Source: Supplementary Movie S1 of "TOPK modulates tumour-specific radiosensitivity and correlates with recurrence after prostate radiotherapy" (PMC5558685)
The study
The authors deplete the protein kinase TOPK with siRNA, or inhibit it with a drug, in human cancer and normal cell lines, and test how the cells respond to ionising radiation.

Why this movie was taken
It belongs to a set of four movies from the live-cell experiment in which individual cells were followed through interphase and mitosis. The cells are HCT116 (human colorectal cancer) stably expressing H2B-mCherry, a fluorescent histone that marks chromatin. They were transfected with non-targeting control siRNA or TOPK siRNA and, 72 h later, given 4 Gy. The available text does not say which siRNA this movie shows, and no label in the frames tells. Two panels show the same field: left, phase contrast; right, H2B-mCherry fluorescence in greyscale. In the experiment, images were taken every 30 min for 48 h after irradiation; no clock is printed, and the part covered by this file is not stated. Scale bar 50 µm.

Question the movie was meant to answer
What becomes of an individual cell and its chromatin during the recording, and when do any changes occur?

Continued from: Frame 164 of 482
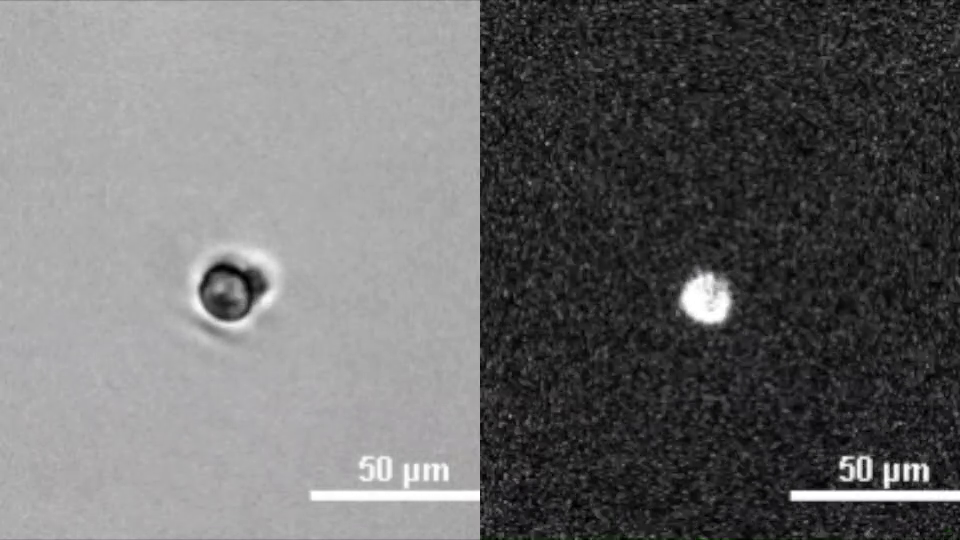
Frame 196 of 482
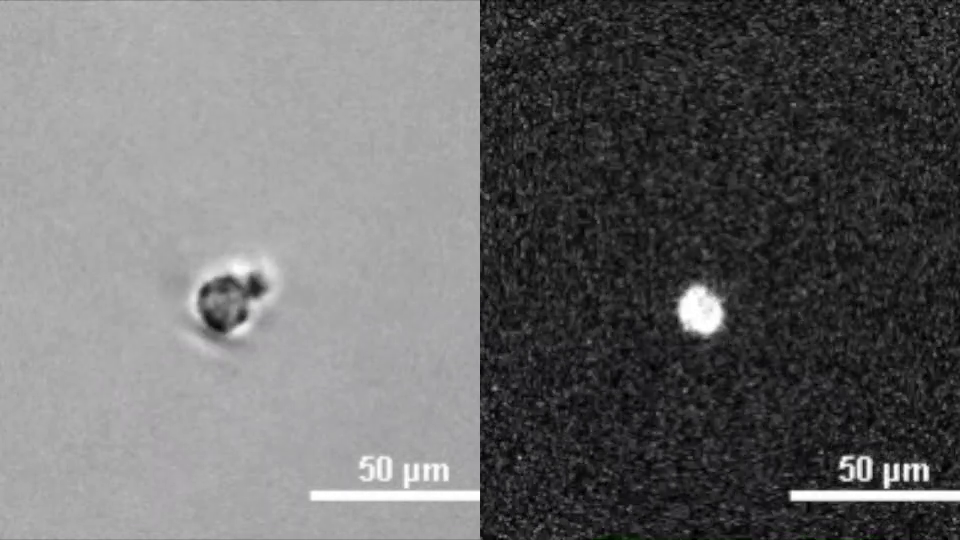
The cell first holds still in its compacted state, then collapses abruptly, which is probably a further step in its death. For most of the interval, the H2B-mCherry mass stays about 15–16 µm across with its weaker zone near the centre rather than at the side facing the satellite body. A nucleolar remnant or a fold could leave such a chromatin-poor centre; a prometaphase ring seen face-on could also, but is less well supported.

In the last image step the chromatin narrows to about 13 by 15 µm and loses that central zone. At the same time the main body loses a further sixth or so of its projected area, its cytoplasm, until now smooth with a dark margin, turns blotchy and granular, and the satellite body becomes smaller, joined by a narrower neck. Loss of volume with cytoplasmic breakdown or surface blebbing explains these joint changes best, although rolling or a focus shift could contribute. The chromatin remains one mass, without anaphase or fragmentation, so death is likely but its mode is not shown.

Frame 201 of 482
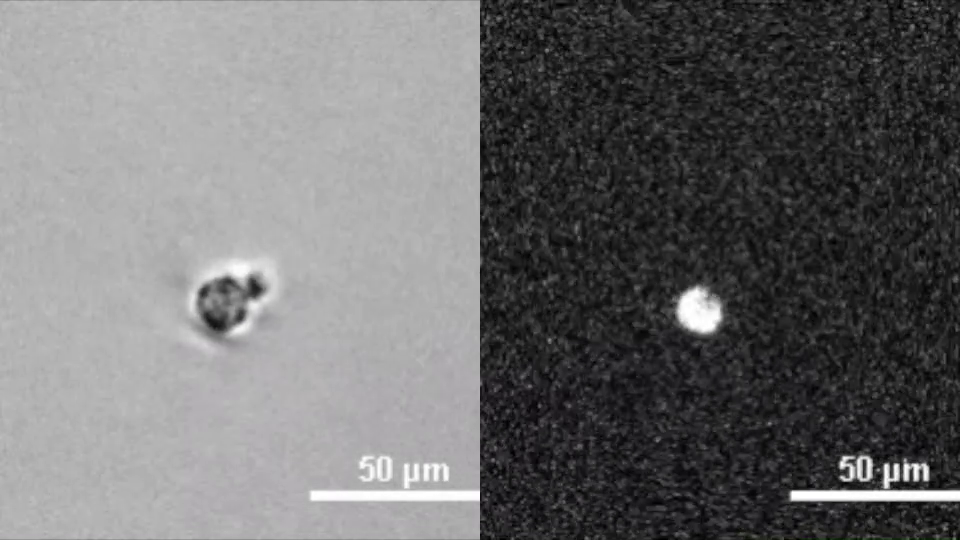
The cell keeps its newly blotchy, granular cytoplasm through two further image steps, which makes a momentary focus flicker less likely. A real change, such as cytoplasmic condensation or surface blebbing during death, is therefore better supported, though a cell that has rolled into a new stable position could look similar. The narrow-necked satellite body and the cell's reduced size and position barely change, so no wave of blebbing has followed.

The chromatin draws in slightly, from about 13 by 15 µm to about 13–14 µm across. Its area is now about a quarter below what it was before the granular change, and its total H2B-mCherry signal has fallen by a similar amount. That fits a compacting nucleus that has begun to lose histone or fluorescence, although saturation and focus limit the measure. H2B-mCherry weakens again at the flank facing the satellite body, leaving a small, mottled indentation there. The chromatin is still one mass, so neither anaphase nor apoptotic fragmentation is shown.

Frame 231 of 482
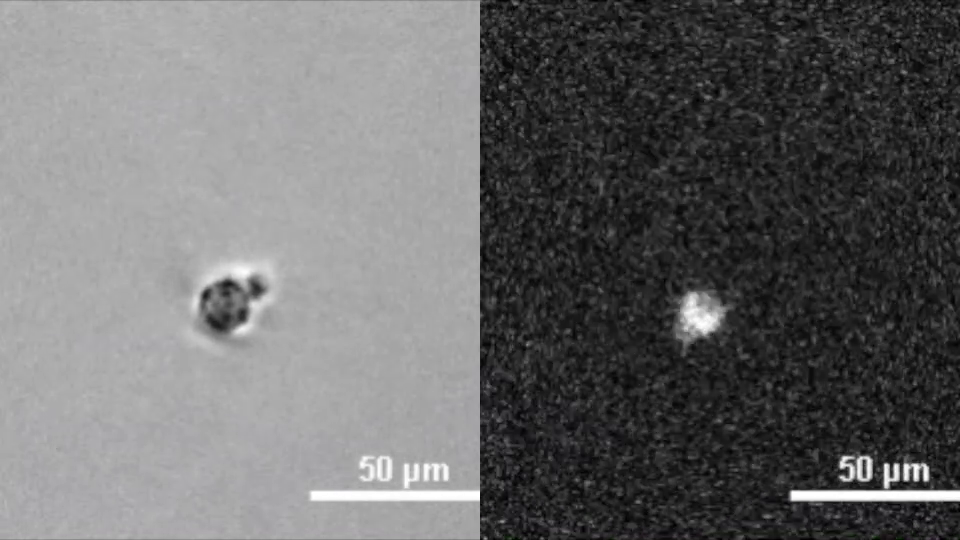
The cell is now very probably dying or dead, because its chromatin is changing in one direction rather than flipping between two shapes. Across successive images, the H2B-mCherry mass goes from bright and nearly uniform to dimmer and mottled, and its margin frays. By the end, a brighter core about 12–13 µm across carries a faint, ragged skirt, with small projections reaching about the edge of the cell body. Chromatin loosening or breaking down, with some histone signal spreading outward as nuclear and cytoplasmic organisation fails, could explain this. Bleaching alone would not fray the outline, and it would not start only now, after the same exposures had left the signal rising for so long; slight defocus could add to the fraying.

The granular cytoplasm persists throughout, so a brief focus flicker no longer explains it well. The cell and its satellite body barely move, and the earlier swings have stopped, which fits failing activity or firmer sticking. The chromatin has neither separated in anaphase nor broken into the discrete, dense bodies typical of apoptosis, so the mode of death remains unresolved. A start from interphase is likelier than from mitosis.

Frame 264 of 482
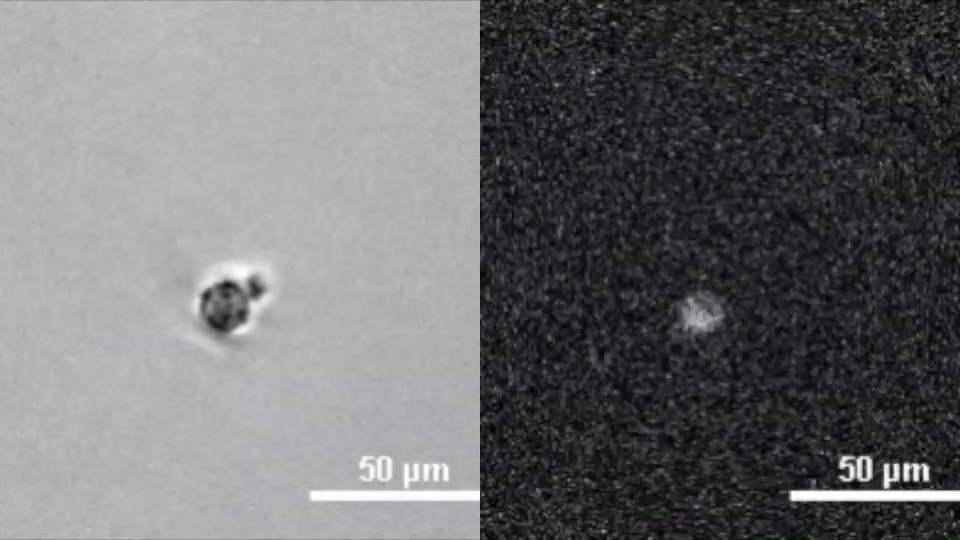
The cell is now more likely dead or in late death than pausing, because its chromatin steadily loses H2B-mCherry signal while the rest of the cell stays almost frozen. Image by image, the bright core dims by about half to a faint, mottled patch about 12–13 µm across, and the ragged skirt and projections shrink back or sink into the background. The last note's idea of histone spreading outward gains no support, as no signal builds up around the core. Histone loss or breakdown, or failing mCherry fluorescence in a dead cell, probably explains the fading. Bleaching without fresh histone synthesis may add to it, but a shrunken, apparently dying cell in a companion movie keeps bright chromatin for some 50 images, so bleaching alone is unlikely.

The granular cell body, about 15 µm across, and its narrow-necked satellite hold their shape and place, so this death involves neither a visible wave of blebbing nor abrupt further collapse. The chromatin fades as one mass, without anaphase or scattered apoptotic bodies. Nothing in this interval tells the cell-cycle stage at which death began.

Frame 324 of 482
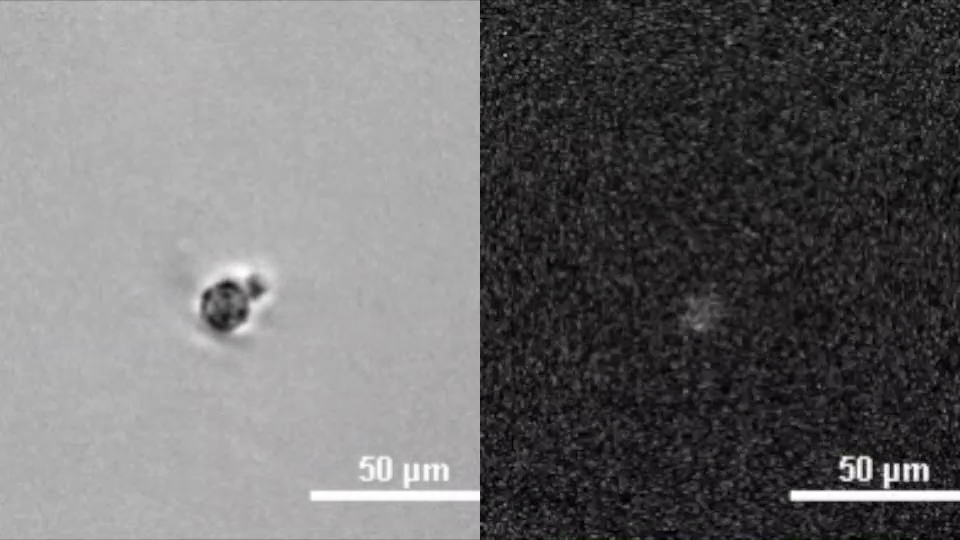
The cell is now very probably a corpse, still losing its chromatin label without coming apart. H2B-mCherry fades over the whole interval, fast at first and then more slowly, to well under half its earlier level, from a mottled patch to a smudge about 12 µm across that barely rises above background. It stays in one place and neither spreads through the cell body nor breaks into pieces. Degradation of histone and DNA, or loss of mCherry fluorescence inside the dead cell, probably causes this. The background stays level, so a change in illumination or display does not explain the fading, though some bleaching may contribute.

The strongest evidence for death is stillness. The coarse granules, the 15 µm body and its satellite keep almost the same pattern throughout, whereas a living cell's organelles and surface would normally keep rearranging. The remnant stays phase-dark rather than swelling into a pale ghost, although membrane integrity cannot be judged. Nothing new shows at which cell-cycle stage death began.

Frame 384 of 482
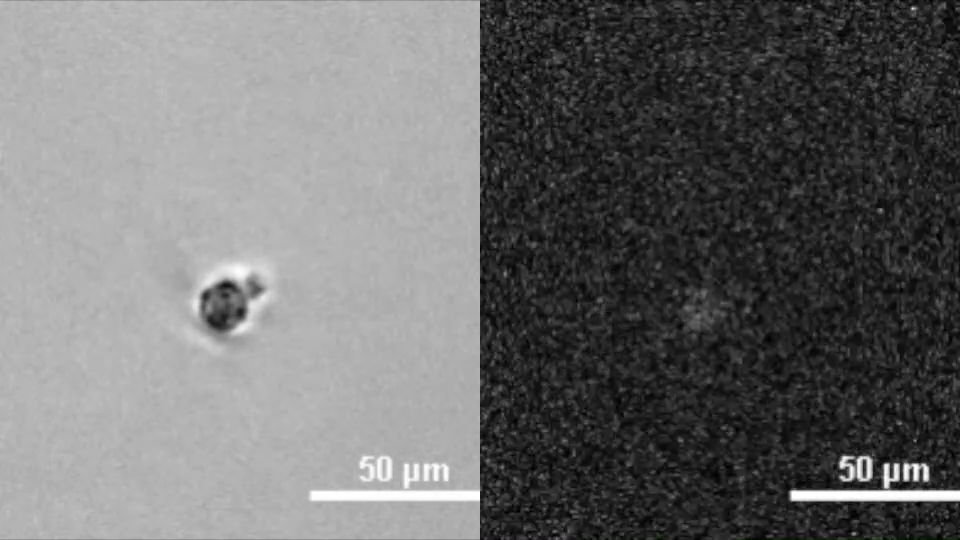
The cell remains an inert corpse, and the loss of its chromatin label has slowed greatly without quite stopping. H2B-mCherry persists as a smudge about 10–12 µm across, in the same place and barely above background. Its apparent size and brightness vary from image to image, mostly as noise, but averaged over the interval it loses about another fifth. The residue may be histone still bound to undegraded chromatin, or simply fluorescence remaining in the condensed body, as the signal is too weak to tell.

The granules and the roughly 15 µm body keep their arrangement. The satellite, in contrast, turns steadily paler and slightly smaller in phase contrast. Because the granular body beside it stays as dark as before, this is probably slow loss of its contents through a leaky or degrading membrane rather than a change of focus. With no neighbour in view to engulf it, the remnant stays in place, neither swelling nor disintegrating. This supports death having occurred earlier, but adds nothing about its mode or the cell-cycle stage at which it began.

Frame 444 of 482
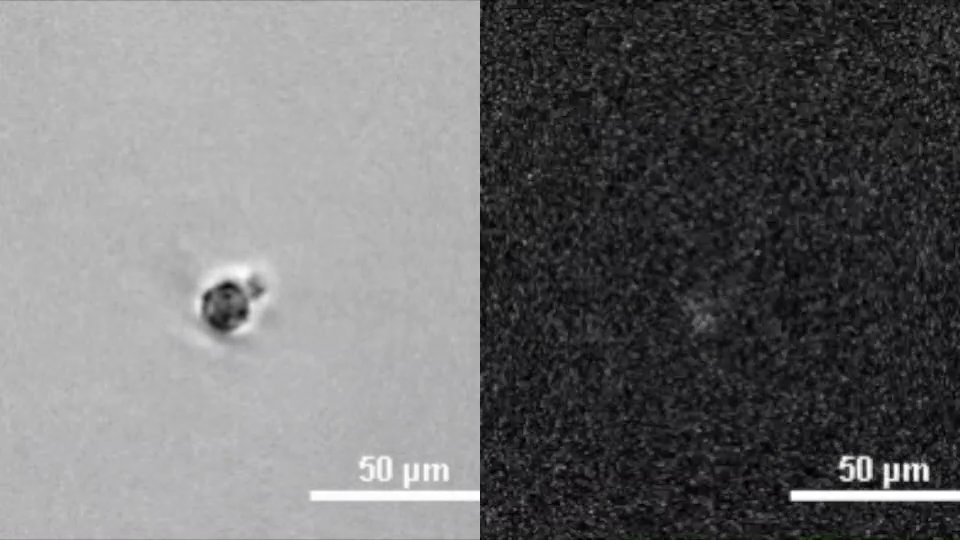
The corpse stays inert, and its remaining nuclear signal has nearly levelled off. The smudge, still about 10–12 µm across and in the same place, flickers within the noise and is on average only about a tenth fainter at the end than at the start. A small stable pool of H2B-mCherry, still bound to condensed chromatin, could explain this. So could autofluorescence, which dead cells often show, so the residue can no longer be read confidently as histone.

The granules and the body of about 14–15 µm keep their arrangement, but the attached satellite goes on paling and shrinking slightly, more slowly than before. Since the main body does not pale with it, slow loss of the satellite's contents remains the best explanation. The corpse neither recovers, swells nor breaks up, which further supports irreversible death rather than a long arrest. It reveals nothing more about how the cell died, or at which stage death began.

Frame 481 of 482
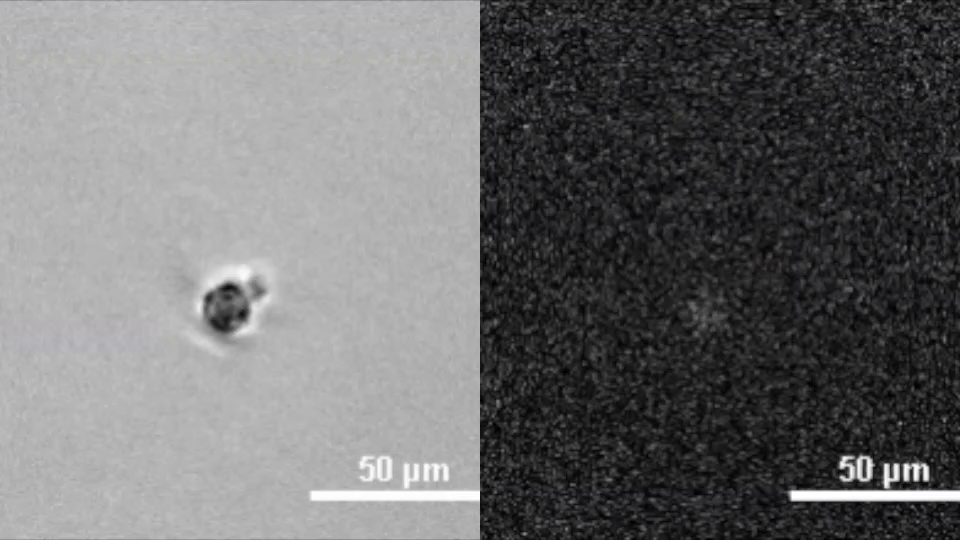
The corpse barely changes through the end of the recording: its granules and its body of about 14–15 µm keep their arrangement, and only the satellite continues to pale a little. The faint nuclear signal flickers but stays in the same place, close to its previous level, so at most a trace more is lost. Such a long, motionless end state fits irreversible death and not a reversible arrest.

Over the whole movie, the cell never spread, divided or separated its chromatin. It stayed rounded while its H2B-mCherry signal rose about one and a half fold, and its one chromatin mass repeatedly turned or changed shape around nucleolus-like spots. It gained a satellite, shrank and darkened from about frame 134, turned granular at about frame 196, and then lost its H2B-mCherry, mostly by frame 324. Death without division, probably from interphase, fits best; death from a delayed mitosis is not excluded. In HCT116 cells with p53, X-rays killed mainly by apoptosis rather than mitotic catastrophe (PMC4274003), which would fit, but the mode is not shown here. Lasting damage from 4 Gy, with or without TOPK loss, could underlie it, but one cell with unknown siRNA cannot show the cause.

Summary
In HCT116 cells, 4 Gy breaks DNA. Checkpoints can delay division, and damaged cells may die in interphase or, if they reach mitosis, missegregate chromosomes or die. H2B-mCherry shows this cell's chromatin. Times are frame numbers; the file holds 193 distinct images, 15 min apart if it spans 48 h, or 96 h in all at 30 min.

From frame 1 the cell was round, unspread and about 20 µm across, with one broad chromatin mass. To about frame 121 its total H2B-mCherry signal rose about one and a half fold, and nucleolus-like spots lay within the chromatin outline until about frame 131. From frame 79 the mass switched reversibly between a broad form and a brighter, narrower oval; through frame 139 it also turned, partly with the whole cell. A soft or flattened interphase nucleus fits best, although a delayed mitosis is not excluded. Between frames 131 and 146 the cell edge turned bumpy, a chromatin-free satellite appeared, and the body lost about a fifth of its projected area and darkened, probably the start of death. At frame 196 it shrank again and its cytoplasm turned granular. By frame 231 its chromatin was dimming and fraying, and by frame 324 H2B-mCherry was barely above background. The nearly motionless remnant persisted to frame 481, its satellite slowly paling. The chromatin never visibly separated.

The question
The movie answers this partly. The cell's outcome is fairly clear: it did not divide and very probably died as a single cell. Frames 1–126 show the rounded cell with one chromatin mass, frames 131–146 the surface bumps, satellite and shrinkage, frame 196 the granular collapse, frames 201–324 the loss of H2B-mCherry, and frames 324–481 the inert remnant. No anaphase, furrow or scattered chromatin fragments appeared. In companion movies, rounded cells form a plate and separate their chromatin within a few images, which this cell never did.

The stage and mode of death are not settled. Interphase is favoured by the nucleolus-like spots, the reversible nuclear shape and the absence of a clear metaphase plate, but no marker of the nuclear envelope or mitosis was used. Death cannot be timed exactly or converted to hours. With one cell and unknown siRNA, neither TOPK loss nor radiation can be identified as the cause.

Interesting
1. The chromatin repeatedly switched shape without dividing (frames 79–139), and its H2B-mCherry signal rose beforehand and alongside. A soft interphase nucleus being squeezed or turned in a loose, growing cell could do this, as could a rotating spindle held before anaphase. Confidence is moderate for an interphase nucleus. Confocal imaging every few minutes with labelled lamin, tubulin and a nucleolar protein, plus a DNA-content or cell-cycle reporter, would test it.

2. The satellite, shrinkage and darkening came well before the chromatin faded (frames 131–146), and the satellite moved as if joined to the cell. It could be an early death bleb or cytoplasm shed by a failing cortex. Confidence is moderate for attachment and volume loss, low for their cause. A membrane dye, annexin V and a ROCK or caspase inhibitor would help separate these.

3. The chromatin label faded as one mass inside a remnant that largely kept its shape (frames 201–324), without obvious apoptotic bodies. This could be non-classical death, or apoptosis with fragments too small to resolve. A dying cell in a companion movie kept bright, condensed chromatin instead, so bleaching alone is unlikely. Confidence is low for the mode. Caspase and membrane-integrity reporters, with living neighbours as bleaching controls, would test it.

